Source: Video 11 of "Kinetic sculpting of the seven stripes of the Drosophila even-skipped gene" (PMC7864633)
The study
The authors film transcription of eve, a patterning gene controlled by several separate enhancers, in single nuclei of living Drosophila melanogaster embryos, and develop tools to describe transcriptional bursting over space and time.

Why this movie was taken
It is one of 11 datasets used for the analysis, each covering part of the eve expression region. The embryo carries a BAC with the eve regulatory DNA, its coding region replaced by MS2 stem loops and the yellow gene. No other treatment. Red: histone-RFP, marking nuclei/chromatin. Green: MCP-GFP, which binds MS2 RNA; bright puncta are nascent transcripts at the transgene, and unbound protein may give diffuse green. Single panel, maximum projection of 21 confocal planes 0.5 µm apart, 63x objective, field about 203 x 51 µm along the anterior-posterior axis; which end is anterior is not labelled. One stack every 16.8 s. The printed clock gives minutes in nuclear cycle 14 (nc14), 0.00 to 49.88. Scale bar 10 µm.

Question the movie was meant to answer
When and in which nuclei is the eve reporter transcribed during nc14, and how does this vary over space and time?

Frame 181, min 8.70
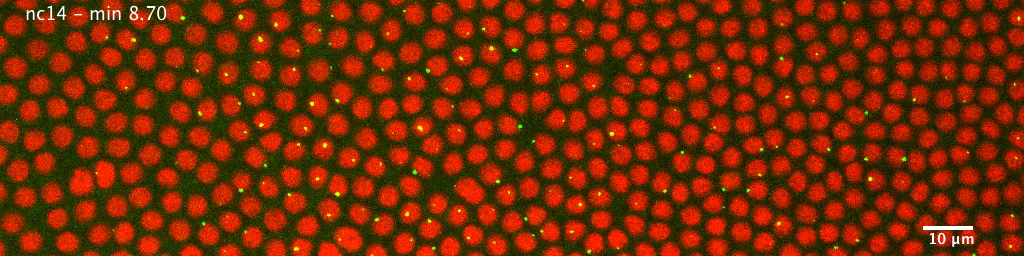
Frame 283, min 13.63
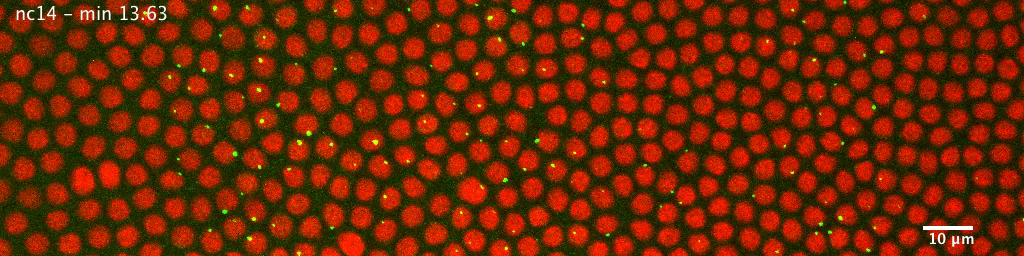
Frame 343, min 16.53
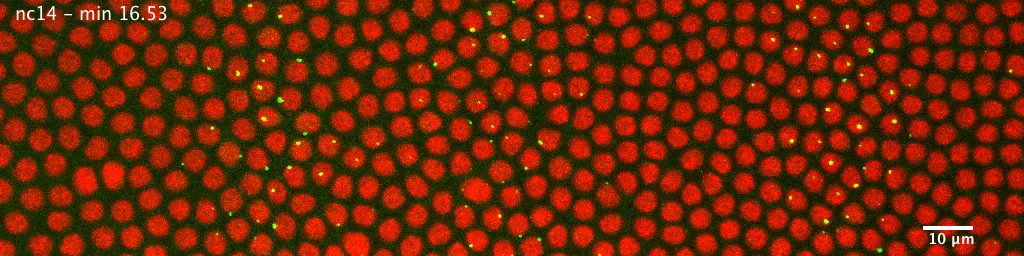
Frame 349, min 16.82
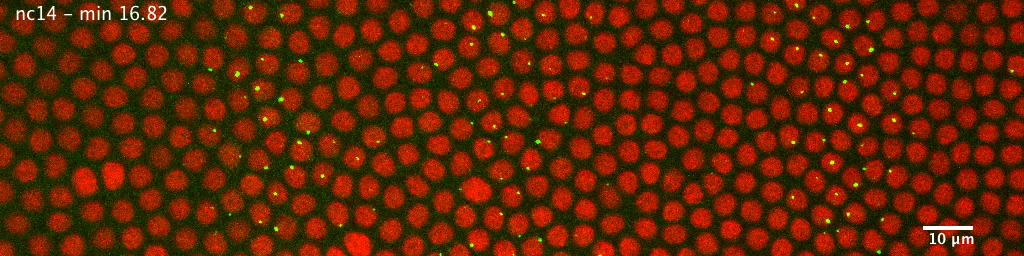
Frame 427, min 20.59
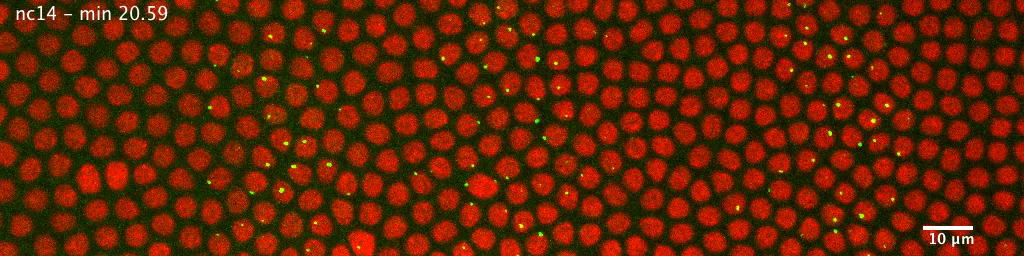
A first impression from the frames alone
Two reporter sites in one nucleus alternate over minutes but go quiet and recover together over tens of minutes. Seen in the close-ups: one side carries a weak spot at 8.41–8.70, the opposite side dominates from 9.86 to 14.21, and the first side leads at 15.66–16.82. Both are on at several samples from 18.56 and bright at 25.52. No clear spot is seen on either side at about 29.87–36.83, only faint traces follow, and clear spots return on one side at 42.63 and the other at 44.08. Inference: fast switching is private to each promoter, while the slow gate is shared and probably set by nuclear factors. The nucleus would then separate intrinsic from extrinsic control of one reporter. The notes described only the fast mismatch.

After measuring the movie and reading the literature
One fused nucleus, two gene copies, shared pause
In one unusually large, apparently fused fly embryo nucleus, two reporter gene copies switched out of step over minutes, then both stayed silent for about 7.5 minutes before returning at different times; 9 of 14 ordinary nuclei along the same stripe edge were also silent across that gap.

What is missing comes first. This is one nucleus. No test here separates a gate set by stripe position from one private to the nucleus; z-stacks and regulator levels were unavailable, and other candidate nuclei had no position-matched control.

At the start of nuclear cycle 14 one nucleus appears as a bright mass, then a dumbbell, then a single outline about 1.5 times normal area. Failed separation of sister nuclei is the likely origin. Since the reporter is paternal, two separated loci are expected, and two sites are lit together in 33 of 69 time points at 9-29 min, which excludes one moving locus.

The described sequence is there at every time point. The sites alternate at 9-17 min (-0.60) but not as a rule (-0.14 over 9-29 min, +0.81 at 25-29). Both are dark at 29.6-36.8 min. The left stops about 1.5 min earlier, and strong signal returns on the right at 40.9 and on the left at 43.2. Correlation is 0.70 slowly and -0.13 quickly.

The nucleus lies on the anterior flank of stripe 2, which retracts and re-expands in this embryo. Of 14 border nuclei, 9 were silent across the whole gap and returned at 38.9-44.1 min, 4 returned earlier and 1 never stopped. Among 11 nearer ones the ON fraction fell from 0.58-0.67 to 0.18 and rose to 0.84-0.95. A third of 91 border pairs share as much slow correlation as the two sites. A private gate is therefore not required.

Several measurements go against a simple positional account. Border nuclei stopped at scattered times (11.9-28.1 min). At 25-27.5 min 7 of 11 were silent while both fused-nucleus sites were bright. The left site follows the border weakly (0.32) and is only 0.40 ON at 45-49 min. A residual correlation of 0.61 remains, inside but near the top of the neighbour range. Position as main cause is put at 0.7.

In other movies the full pattern was found 0 of 4 times. Four oversized D3 nuclei gave fast correlations of -0.25 to 0.02 and slow ones of 0.26 to 0.65, but their two-site identity is uncertain and 0 of 4 show the long pause with both sites returning.

The source paper reports active/quiescent switching and anterior gain at stripe edges, and plots it for stripe 2. It leaves sister-copy correlation open; I saw no fused nuclei mentioned. Figs 1-5, Fig 8 and the reporting form were not opened. Two-allele imaging exists. What is left is one illustrative nucleus; the cause of its pause is untested.

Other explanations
1) Gate private to this nucleus (local factors, ploidy), ~0.12. For: residual 0.61 near the top of the neighbour range; late shared burst at 25-27 min while the border was already quieter. Against: inside that range, n = 1. 2) Chance overlap of independent silences on a quiet flank, ~0.12. For: staggered stop and return. Against: 0 of 121 circular shifts gave a joint OFF as long (95th percentile 5.5 min), but shifts are not independent and the nucleus was picked because of the silence. 3) Competition between copies, ~0.03. For: -0.60 at 9-17 min, -0.75 at 37-42, and a fast value lower than 88% of neighbour pairs. Against: both on in 33 of 69 points, +0.81 at 25-29 min. 4) Two nuclei overlapping in z, or the left spot belonging to an adjacent nucleus, ~0.03: not excludable in a projection; one outline lasts ~44 min and the left spot at its rim travels with it. 5) One moving locus: excluded by simultaneous spots. Bleaching: unlikely (signal returns to full); local focus change of this nucleus: not testable.

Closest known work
Nearest opened: PMC7864633, same data; reports nuclei switching between bursting and quiescent states as stripe edges move; pools one trace per nucleus. PMC9311490, opened for one returned passage: MS2/PP7 allele-specific imaging of two homologous alleles; asks whether alleles behave independently and finds each homozygous allele makes ~25% less RNA; no shared pause in the passage read. Left as new: only one resolved two-site nucleus showing both timescales at a stripe edge. Abstracts only: PMC10948998 (Kruppel dosage shifts eve borders), PMC5402966 (stochastic model of stripe 2), PMC11627552 (eve bursting strategies). No match for fused blastoderm nuclei with transcription spots. Lammers 2020, Bothma 2014, Little 2013, Zoller 2018 and two-allele bursting work are recalled or cited leads, not found or read.

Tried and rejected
Alternation as a rule (both on in 33 of 69 points). Border nuclei pausing in synchrony (last ON spread 11.9-28.1 min). Nucleus at x~354 in the main movie: a single early spot, off at 9.9 min, at the frame edge; pair at x~85-110 lies outside the stripes; neither usable. Stripe 2 retraction as a general feature: clear in D10 only, not clear in D8 or D9; D8 and D11 show anterior gain without it. D3 candidates are weak evidence: chosen by size alone, not followed back to mitosis, spots at some rims may belong to neighbours, two-cluster tracking drops to zero at missed detections, and in 112,362 the second site had not fired before the 23.2-26.7 min gap.

